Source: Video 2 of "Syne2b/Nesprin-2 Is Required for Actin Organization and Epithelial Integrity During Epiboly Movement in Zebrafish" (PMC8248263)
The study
Syne2b is a giant protein that can bind actin and is anchored to the nuclear membrane by its C-terminal KASH domain. The authors used CRISPR/Cas9 to make a large deletion in syne2b, predicted to truncate the protein before the KASH domain, and studied embryos during epiboly, when the blastoderm thins and spreads over the yolk cell.

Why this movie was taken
To follow cells of the enveloping layer (EVL, the superficial epithelial monolayer) live in a maternal-zygotic syne2b mutant (MZsyne2b), lacking normal Syne2b from both mother and embryo. Supplementary Movie 1 is the wild-type counterpart. LifeAct-GFP (green) labels F-actin. Single panel; the embryo is mounted in 1% low-melting agarose and filmed at 70% epiboly. The methods give 5 min intervals for 1 h; this file has 12 frames. No clock or scale bar is visible in the frames supplied. The thin arrows and the thick arrow were added by the authors to mark places of interest.

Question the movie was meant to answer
How do F-actin distribution, cell shape and cell contacts in the EVL behave over time in an MZsyne2b embryo?

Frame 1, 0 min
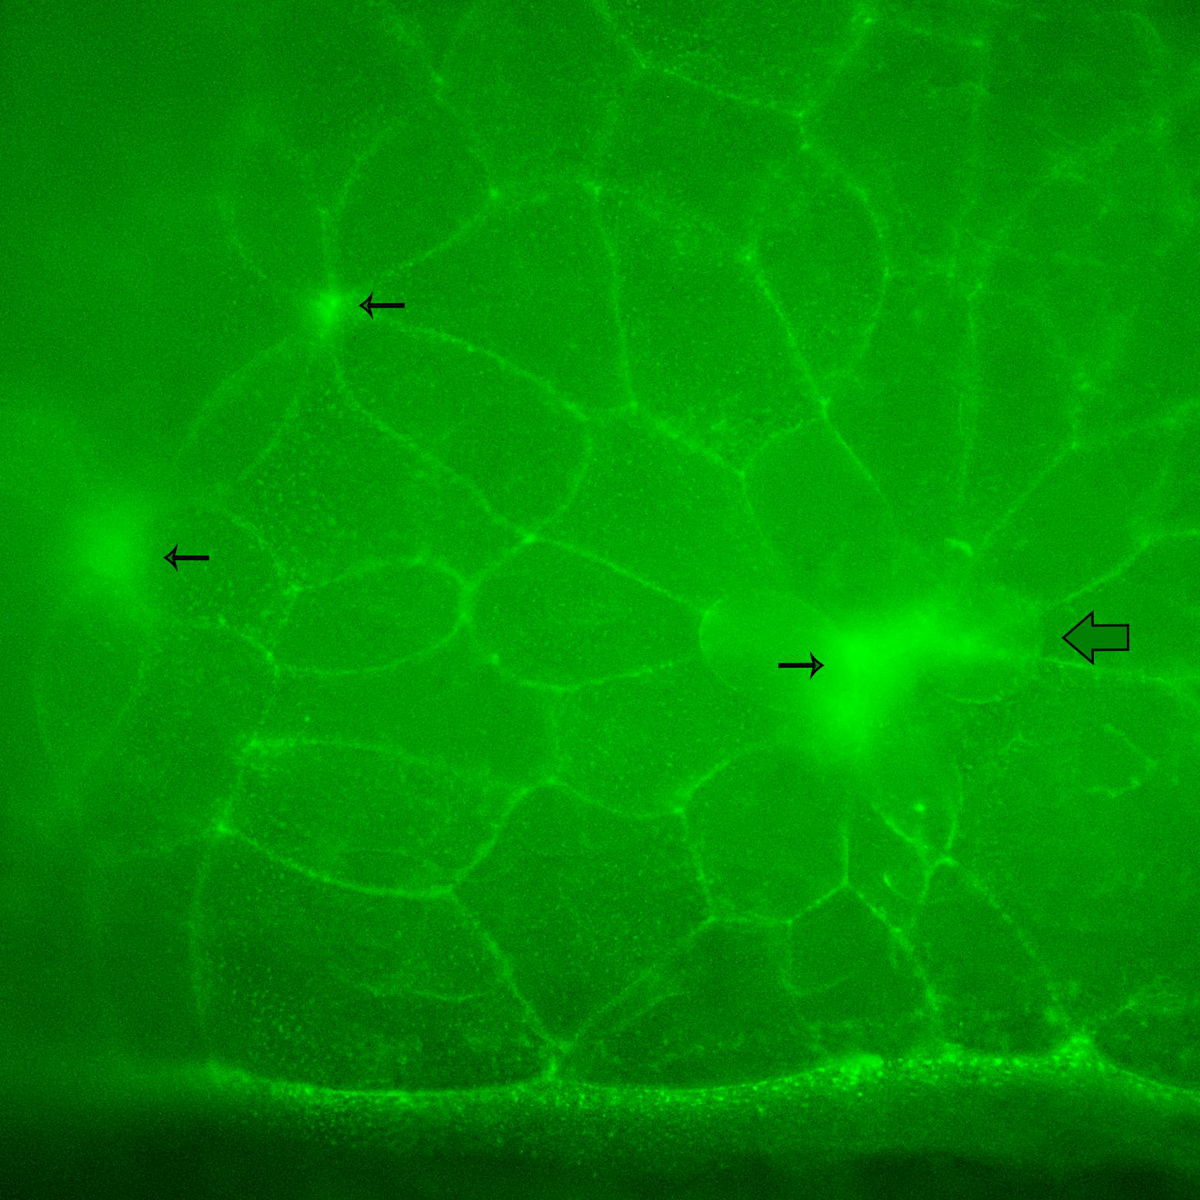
The enveloping layer (EVL) is a one-cell-thick epithelium being drawn over the yolk cell. Its cells are bounded by cortical F-actin at their junctions, which LifeAct-GFP reports as a network of outlines. In zebrafish generally, marginal EVL cells are tightly joined to the yolk syncytial layer, where a contractile, flowing actomyosin band pulls the sheet vegetally; cells must stretch, divide and rearrange without losing contact. Here the margin is the dense, punctate F-actin band beneath the last row of cells, bowed between the points where their junctions insert, as expected if it is under tension.

Syne2b would normally link actin to the nuclear envelope through its KASH domain. Without that anchor, the movie asks whether actin organisation and cell contacts hold up during spreading.

Most junctions are continuous now, but cells vary widely in size and outline. F-actin is concentrated at a few sites: several junctions converge on a compact, rosette-like focus, and two larger accumulations lie elsewhere, the biggest flanked by rounded cell outlines. Their blur suggests they sit partly outside the focal plane, so they could be contracted apices, or cells rounding or being extruded. One frame cannot distinguish these, or show that the mutation causes them.

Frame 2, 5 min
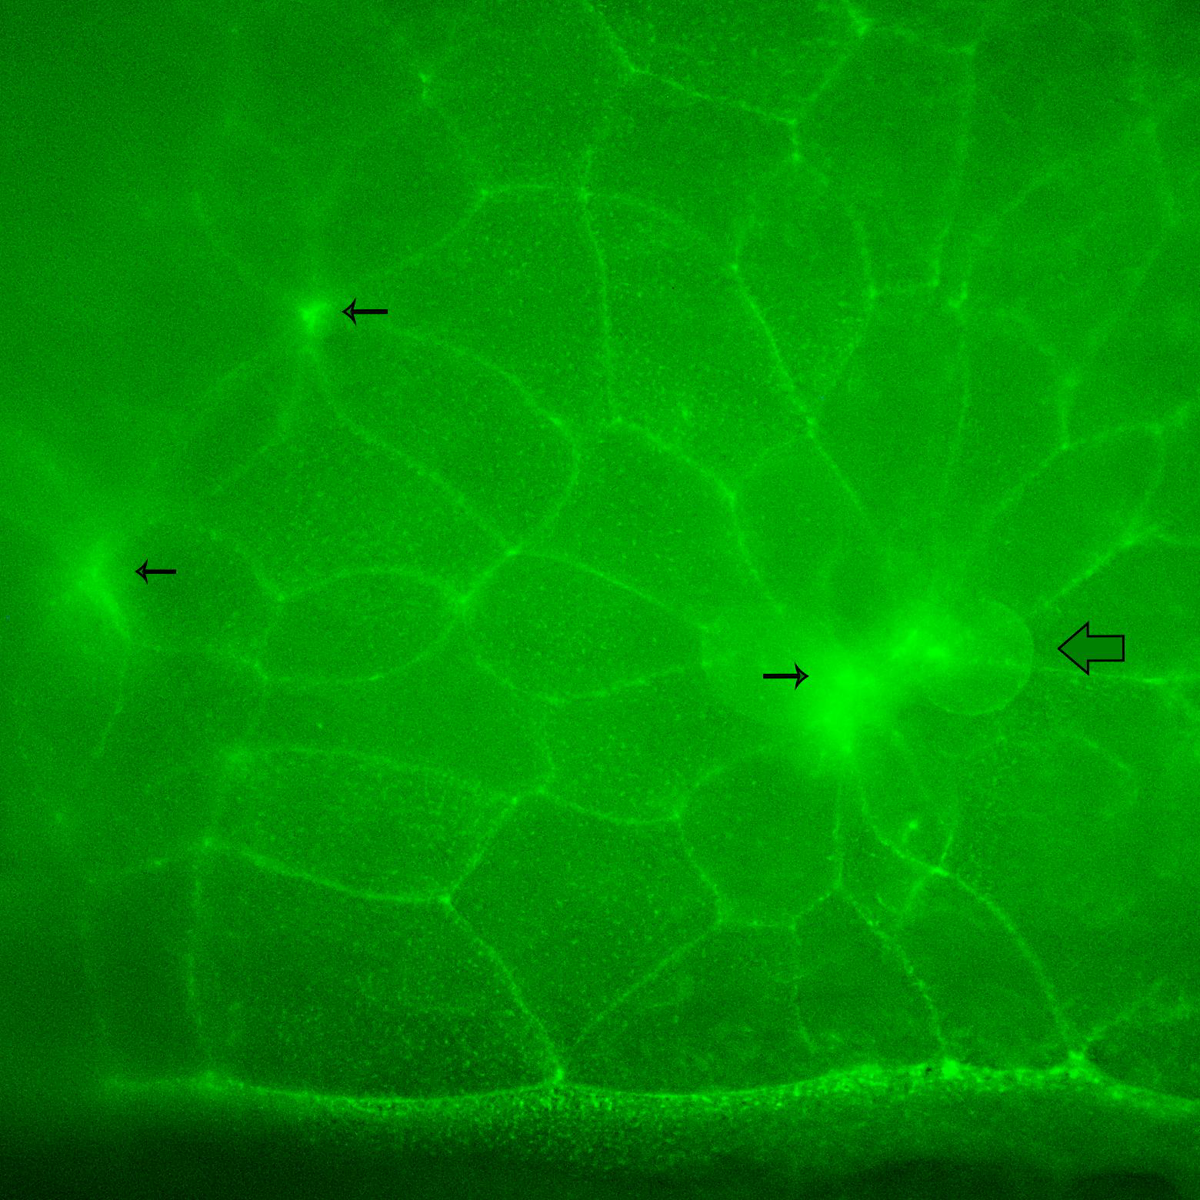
The three F-actin accumulations, which the authors call actin-rich plaques, persist, so they are not brief flashes of actin assembly. Neighbouring cells still taper toward the largest, their junctions radiating from it, which favours a local contraction drawing in cell edges. It now resolves into two maxima, a main focus and a patch beside it. The lateral accumulation is a sharper streak with junctions running into it, making a contracted focus more likely there too, though a small focus shift could also sharpen it.

Beside the largest accumulation, the profile at the thick arrow, which the authors mark as cell detachment, is now a smooth, nearly complete circle. Its arcs fitted a circle of about the same radius at 0 min, so it was already round and has probably just come into focus. A junction runs faintly across it, so it probably lies above or below the junctional plane. It could be a rounding cell, one being squeezed out, or a large bleb; its thin F-actin rim does not decide between these.

Elsewhere contacts hold: junctions stay continuous and still insert at the marginal actin band. Cells and margin shift together only slightly, so vegetal advance cannot be separated from drift.

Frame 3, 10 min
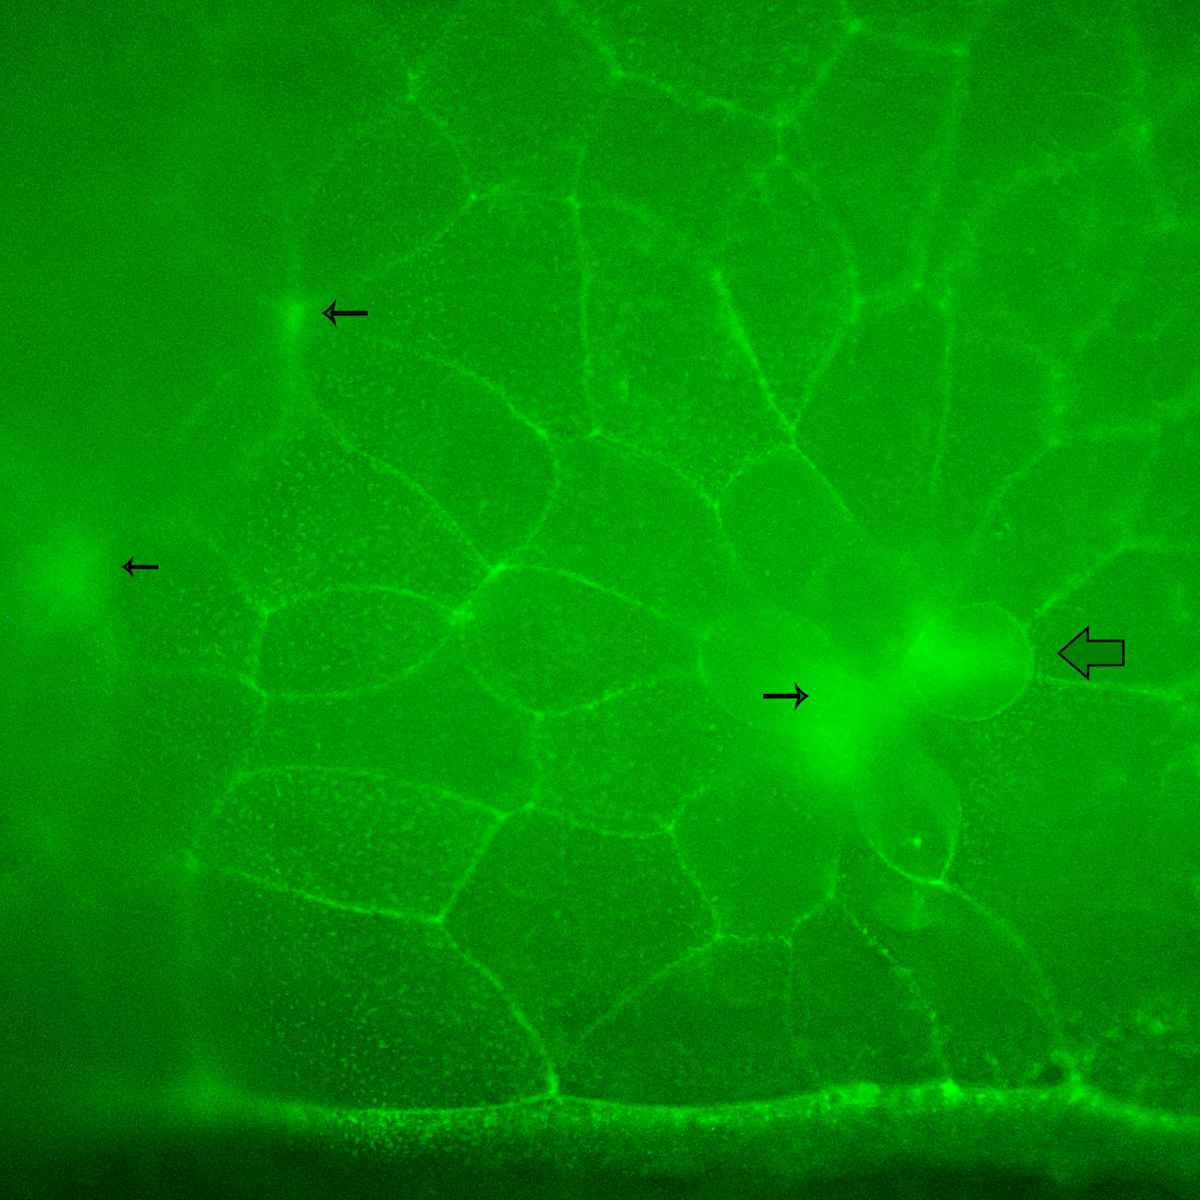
Cells on several sides of the largest F-actin accumulation are rounded, so the disturbance involves a cluster rather than one cell. The near-circular profile at the thick arrow has a more complete F-actin rim and a brighter interior, but its radius is unchanged, so it has sharpened rather than swollen. The rounded outline on the opposite side and the teardrop-shaped cell toward the margin, both present earlier, are also clearer; the teardrop stays anchored at its vegetal vertex. The junction that crossed the circular profile now ends at its rim, perhaps because its inner part has been displaced or left focus.

Contraction at a shared focus could squeeze cytoplasm outward and dome the cells, though extrusion, partial detachment or blebbing remains possible. The focal plane has probably shifted, sharpening these outlines while blurring the accumulations. On the lateral side, both other foci and the nearby margin have blurred, so softer F-actin there need not mean disassembly. Below the upper lateral focus, junctions that diverged just beneath it now share a hazy stalk about twice as long, which could be a rosette starting to resolve or two blurred edges.

Away from the cluster, most contacts hold, without visible separation of cells.

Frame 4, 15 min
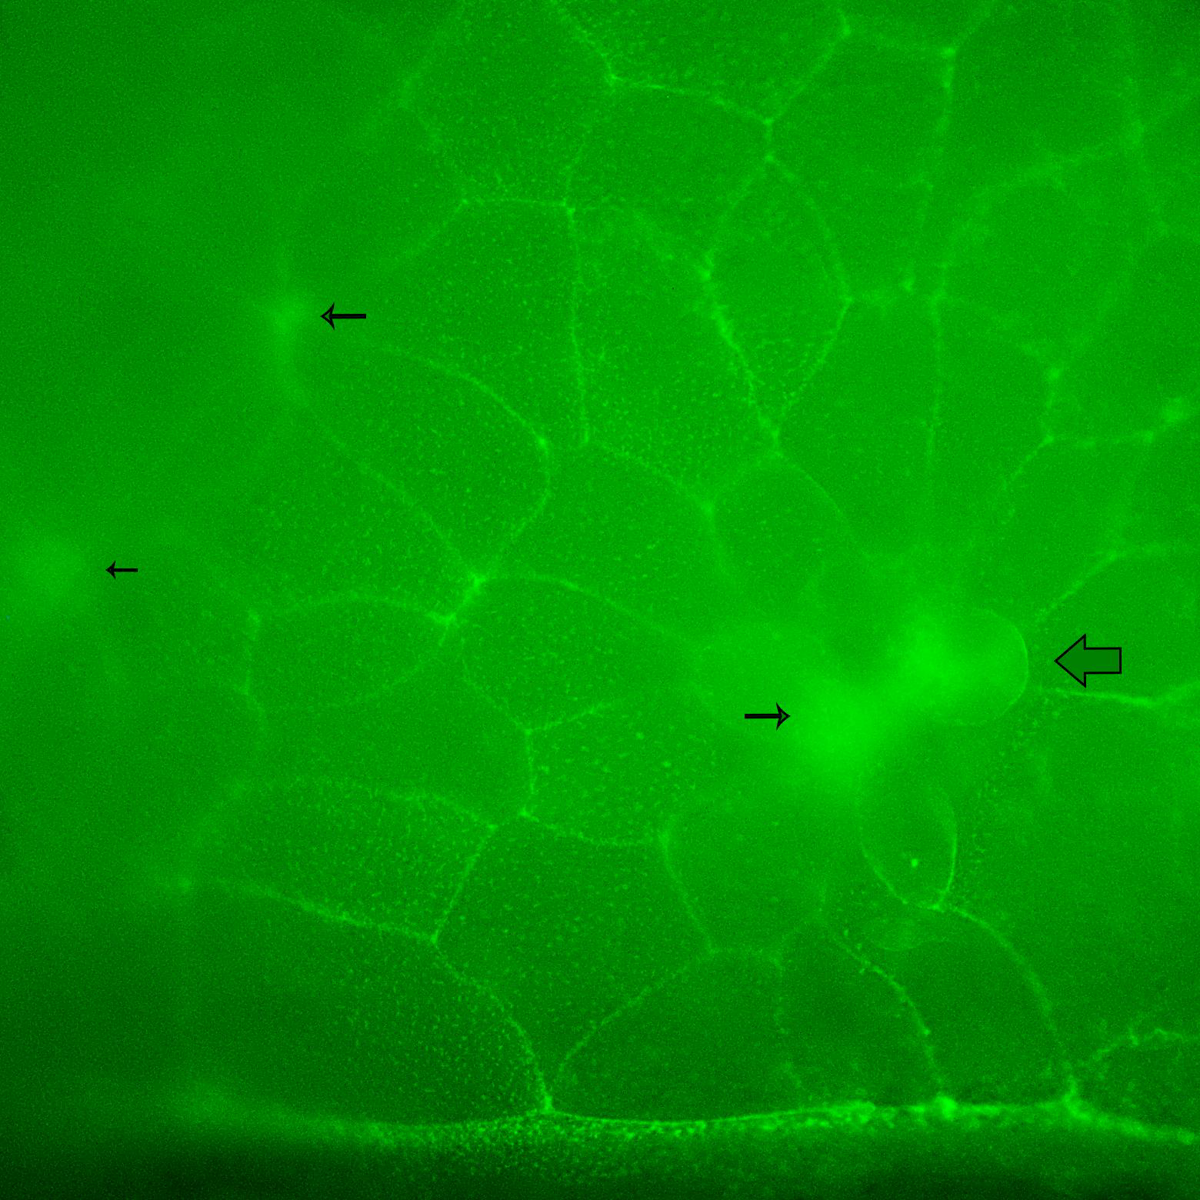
The contracted-looking cluster persists, and the cells around it neither separate nor visibly leave the epithelium. Junctions still taper toward the main F-actin accumulation. The near-circular profile keeps its outer actin rim at nearly the same radius, so it has not grown measurably. Its inner rim and the rounded outline opposite have faded into haze, as have both lateral foci, which a focus change explains better than actin disassembly or collapse of the bulges.

The sheet also seems to stretch slightly along its animal-vegetal axis: vertices at and near the margin move vegetally two to three times as far as most of those farther toward the animal side, which uniform drift alone would not produce. The teardrop cell's anchored tip moves about as far as any of them, while its width does not measurably change, so it may be pulled between the cluster and the margin without yet narrowing. Marginal junctions remain inserted in the actin band, so the mutant sheet still transmits pull here.

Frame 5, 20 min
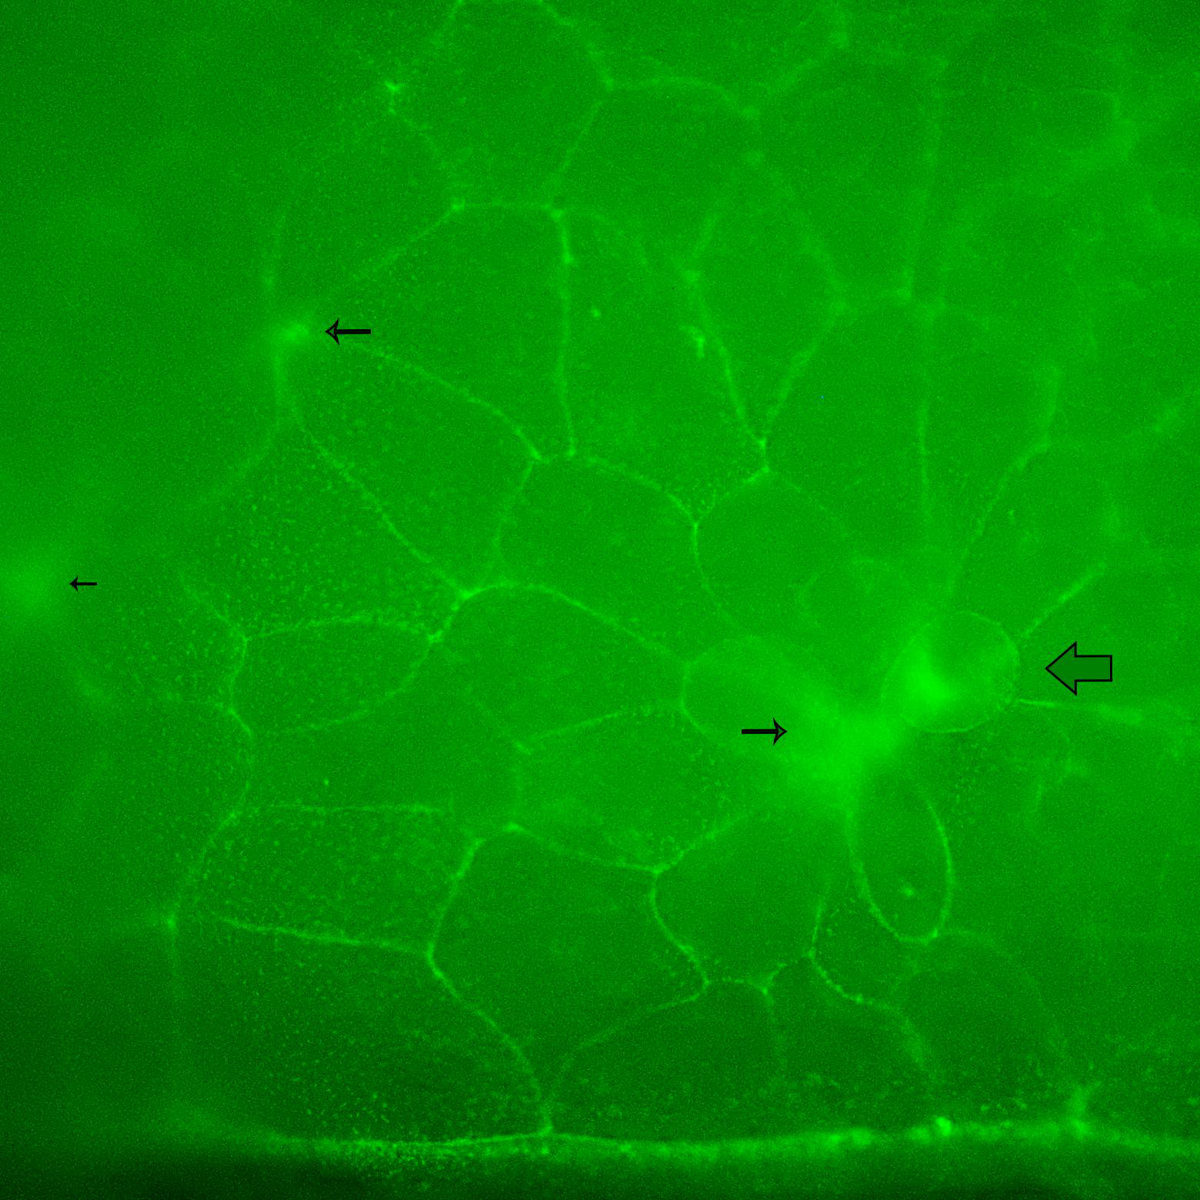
The rounding around the main F-actin focus is a lasting feature of the cluster. The profile at the thick arrow again shows a nearly complete cortical rim, and the rounded outline opposite has sharpened again, confirming that its fading at 15 min was focal. Inside the first profile, F-actin signal is concentrated toward the shared focus while the outer rim stays thin. That would fit contraction at the focus with cytoplasm displaced outward, although actin above or below could be overlapping the profile. Neighbouring junctions reach the outer rim, but one crossed this profile at 5 min, so their ending there cannot show whether the rounded cell is still in the sheet.

The sheet keeps stretching, unevenly. Vertices just vegetal to the cluster and the teardrop cell's tip move slightly farther than the margin and about twice as far as animal-side vertices. The main focus moves nearly as far as the teardrop's tip, as far as its blur allows, so it is carried with the sheet rather than holding it back. The round profile hardly advances while the actin patch inside it does, so the rounded body seems only loosely coupled to the sheet.

The upper lateral focus is compact again with junctions radiating from it, so it too persisted. No contacts visibly open.

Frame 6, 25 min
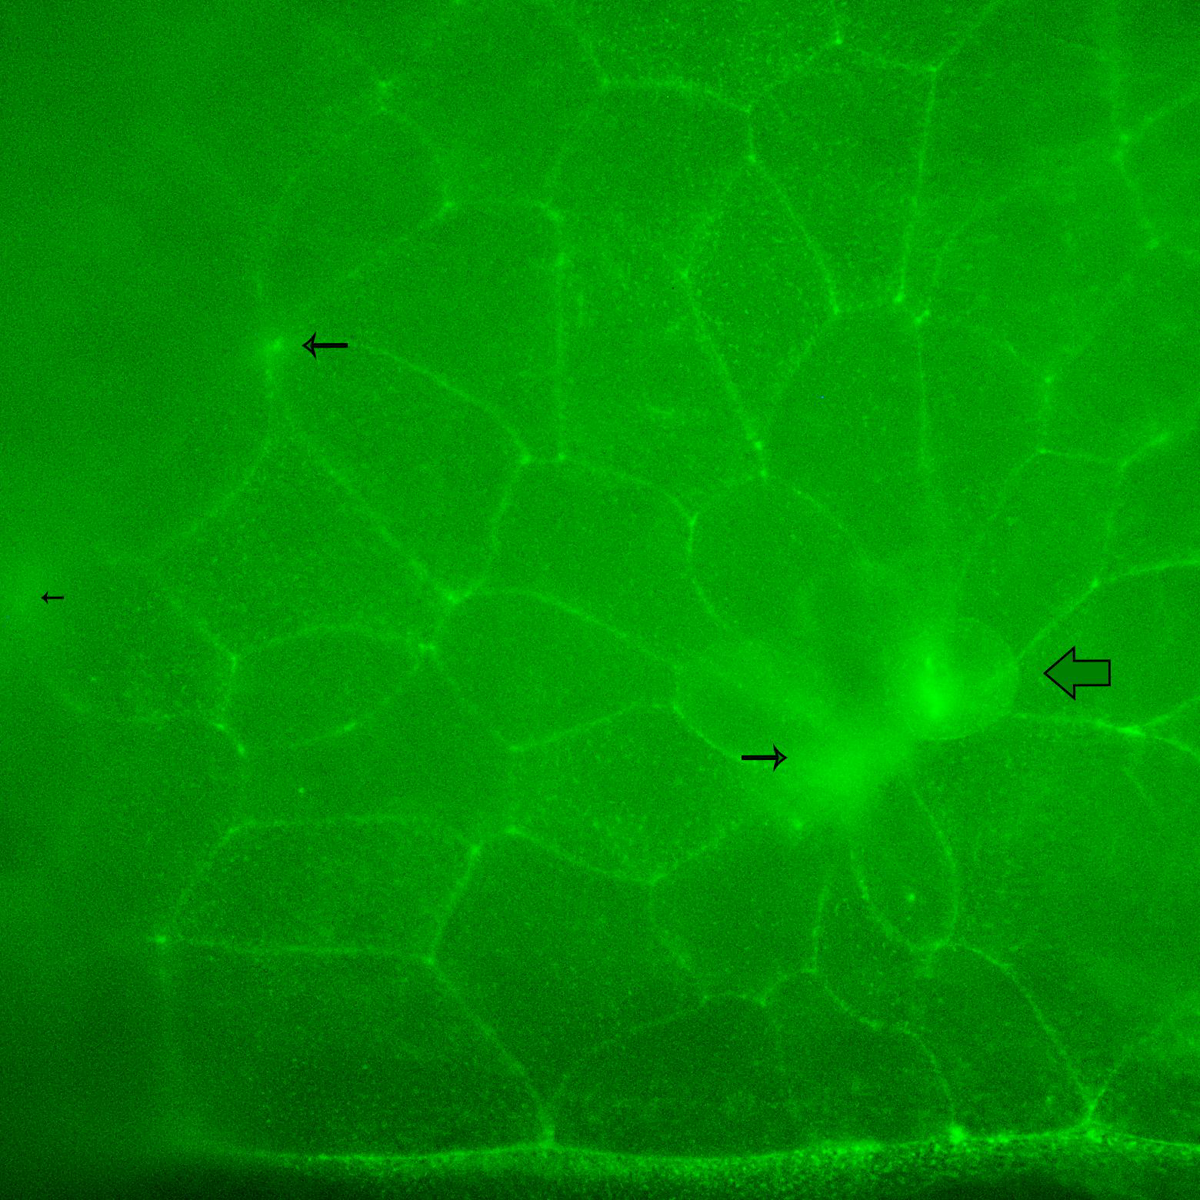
The main F-actin focus continues to move with the stretching sheet. It shifts toward the margin somewhat more than the teardrop cell's tip and about twice as far as the round profile, and the lower edge of the rounded outline opposite moves with it; its blur makes its position approximate. The round profile again lags, as expected if it is only partly coupled to the junctional plane.

The main focus and the actin-rich patch inside the round profile remain separate maxima, about as far apart as before. The cluster may therefore contain two linked contractile sites, or actin at different depths. The profile's radius is unchanged, so there is no sign of progressive swelling; a cell that had already rounded up and partly left the sheet would also keep its size.

Contacts still transmit load. The teardrop's tip is clearly a shared vertex, joined by a continuous junction to the marginal actin band, while the bundle beside the round profile resolves into an intact branching vertex. Refocusing probably reveals these rather than new assembly. Elsewhere, marginal vertices keep advancing more than animal-side ones, so spreading continues.

